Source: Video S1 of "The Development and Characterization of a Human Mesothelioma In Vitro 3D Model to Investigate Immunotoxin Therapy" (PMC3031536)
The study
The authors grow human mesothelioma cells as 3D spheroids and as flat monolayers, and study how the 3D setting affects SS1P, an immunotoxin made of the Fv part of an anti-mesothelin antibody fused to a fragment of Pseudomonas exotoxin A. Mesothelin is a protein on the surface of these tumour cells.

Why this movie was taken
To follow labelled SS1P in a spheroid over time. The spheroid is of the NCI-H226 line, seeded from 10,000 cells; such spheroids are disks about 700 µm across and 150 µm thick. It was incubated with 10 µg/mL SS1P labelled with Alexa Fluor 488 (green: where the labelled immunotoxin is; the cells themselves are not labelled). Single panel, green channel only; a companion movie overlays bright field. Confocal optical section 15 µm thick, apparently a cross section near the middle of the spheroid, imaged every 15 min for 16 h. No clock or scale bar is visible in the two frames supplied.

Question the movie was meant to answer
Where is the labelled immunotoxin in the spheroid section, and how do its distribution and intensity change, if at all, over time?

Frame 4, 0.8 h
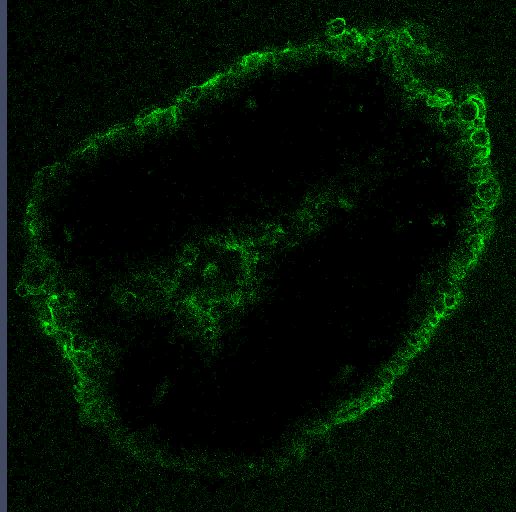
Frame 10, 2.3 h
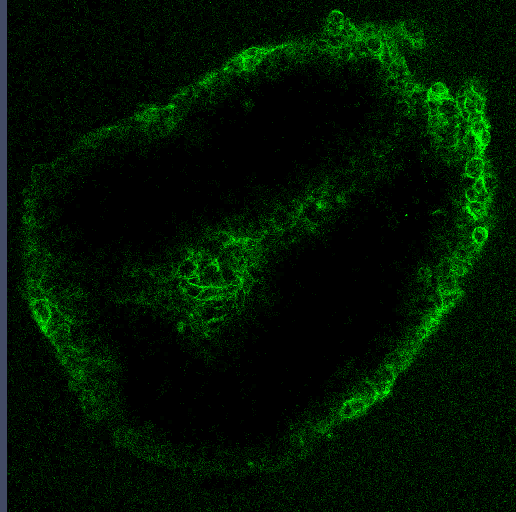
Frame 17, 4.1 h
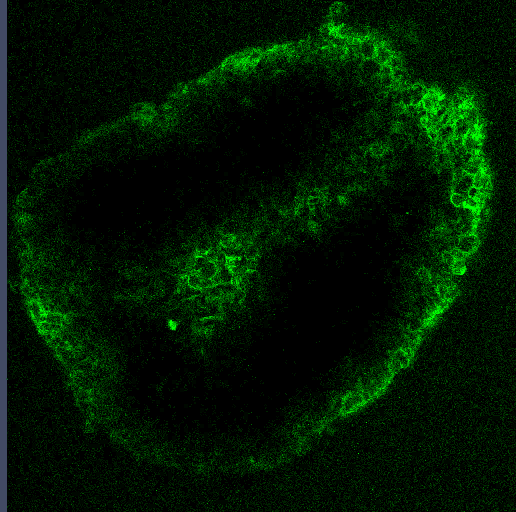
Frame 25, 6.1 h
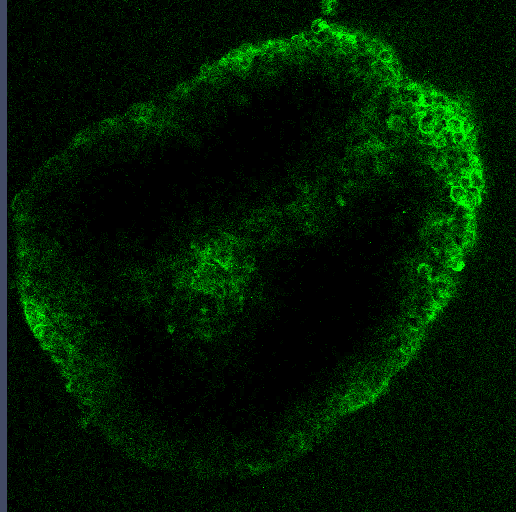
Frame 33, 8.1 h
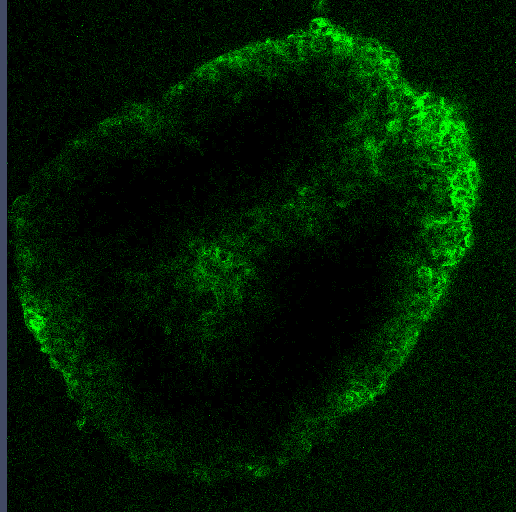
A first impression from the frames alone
The labelled interior forms an axial seam between two dark lobes, which may be a fold or fusion line. Seen: interior label is not a random set of gaps. It lies along one elongated band that lines up with the marginal recess and continues faintly past the centre. Two large, smooth dark zones flank it for hours. Inference: the disk could have formed by folding, or by fusion of two aggregates, leaving a looser internal surface that opens at the recess. That would give the recess, the fast central labelling and the spared flanks one architectural cause. A thinner region of the disk, with less scattering and shorter entry from the faces, is an alternative.

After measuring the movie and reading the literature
Spheroid's labelled mid-line is probably a surface trough
In one tumour-cell disk, a stripe of drug label along the long axis is there from the first image and does not grow in from the notch at the edge, so it is most likely a groove or thin strip on the face of the disk near the optical section, but no test of depth exists and an internal fold is not excluded.

No depth stack, inert tracer or second spheroid exists, so the cause cannot be tested here; everything below is one spheroid in one plane.

The disk does hold a single labelled stripe between two dark lobes. In three early windows spanning frames 1-10, 91-93% of the labelled core area is one object about 248 x 100 px, within 3 degrees of the spheroid's own long axis [19]. At frame 4 the stripe has 23 counts and its flanks 0-1 [14]. The lobes stay nearly black for hours [10].

Two details change its meaning. The stripe is visible on the first image, at 5-7 counts against 8-15 in medium and 0-0.5 in the lobes, and its texture persists [35]. And it does not fill from the recess: at frame 4 the stretch between recess and stripe has 3 counts, the stripe 21 and the centre 31 [10]. All 5 bins in that stretch reach 15 counts at frames 8-10; all 13 stripe bins do so at frames 2-4 [14]. On the far side a gap remains before the rim [14]. Label therefore probably came from outside the plane (inference).

The companion overlay, the same spheroid, supports a structural cause. At frame 1 the bright field is brighter and more finely textured in the stripe [19]. Over 74 core blocks, early label tracks texture (rho 0.80) and brightness (0.62), and still does after removing distance to the edge (0.77, 0.56). Of the 15 sharpest blocks, 10 are labelled and none is in the unlabelled class; green leakage is excluded [36]. The simplest reading is a trough, bend or thin strip along the long axis, the first reader's own alternative.

Measurements that fit less well: stripe cells were dim at time 0 when rim cells were already at 23-29 counts [35], which would suit a narrow cleft; the brightness match is better with the mask turned by 15 degrees [19]; the recess lies close to the long axis and its sector labels earliest of 12, though the outline used bridges the notch [36]. A fold opening onto a face cannot be told from a trough. Fusion of two aggregates has no direct evidence.

The paper prints the stripe in Fig. 4A but does not mention it, and says label at 0 h was confined to the outer surface and never reached the centre [5, 30, 32]. That does not fit the geometric centre of this section, though it may hold for deep tissue. All seven figures were opened; only Fig. 4 shows this experiment. Nearest other work is on bean-shaped spheroids (PMC11820107 [20, 26]) and optical dark centres (PMC6646385 [27]). What is left is an uncommented feature of one spheroid, with a probably ordinary geometric cause.

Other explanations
1. Deep fold or fusion line of two aggregates with a loose internal surface (about 20%). For: single axial band, two lobes, creases, recess lies within about 7 deg of the long axis and the recess sector is the earliest labelled of 12 at 40-60 px inside the outline (frame 2; partly because the convex outline bridges the notch) [36]. Bright-field texture and brightness would fit a cleft too. Against: in early frames the band does not fill from the recess; it does not cross the whole disk; no continuous dividing line in bright field. A fold opening onto a face grades into the trough reading. Two separate parent aggregates: no direct evidence.
2. Looser packing or leakier junctions without a surface (about 8%). For: brighter bright field. Against: signal in the band at time 0 with dark tissue between it and the rim. Packing untested.
3. Optical attenuation in thicker flanks hiding label (about 5% as sole cause; probable contributor). For: flanks darker in bright field; confocal dark centres can be optical (PMC6646385). Against: label fronts move into the lobes; small specks in the lobes are visible at 8-32 counts, depth unknown [14].
4. Noise, autofluorescence or display artefact (about 2%). Against: persistent texture and 12-fold rise at the centre [10, 35].

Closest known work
Nearest: PMC3031536 (opened), the same recording; prints the band in Fig. 4A without describing it. Left as new: only the description of the band and its filling order in one spheroid.
PMC11820107 (opened, passages): side views of tumour spheroids, 10,000-cell seeding gives flattened 'elongated, bean-shaped' profiles, and bottom views miss 3D shape. Same: non-symmetric shape at the same seeding number. Differs: other cells (DU 145 in the fusion work), no ligand entry.
PMC6646385 (opened, passages): confocal dark centres from poor light penetration although stain was present. Differs: no axial band.
PMC8795241 (opened, passages): small dye fills intercellular space in minutes, labelled albumin slower. Differs: no seam.
PMC3380922 (opened, passages): same H226 disks, called uniform; no fold in the passages read.
PMC2746604 (not opened): IgG diffusion in spheroids.
Searches on fold, bowl, dimple, toroid and fusion seam found nothing closer [16, 23, 24, 29]; open-access titles and abstracts only.

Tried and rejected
Entry through the recess along a seam: not supported in early frames (gap dark while band fills) [10, 14]. Through-seam to the opposite margin: a dim extension with a gap [10, 14]. Frame-1 band as noise: rejected [35]. Green leaking into the bright-field channel: rejected, rho -0.08 [36]. Label following mere distance from the edge as the cause of the bright-field match: rejected by partial correlation [36]. First spheroid mask failed (outline not closed) and was replaced by a convex hull [13, 19], which bridges the recess, so the sector timing there is biased towards early [36]. Thickness and focus cannot be separated in bright field; rotation test is weak [19].

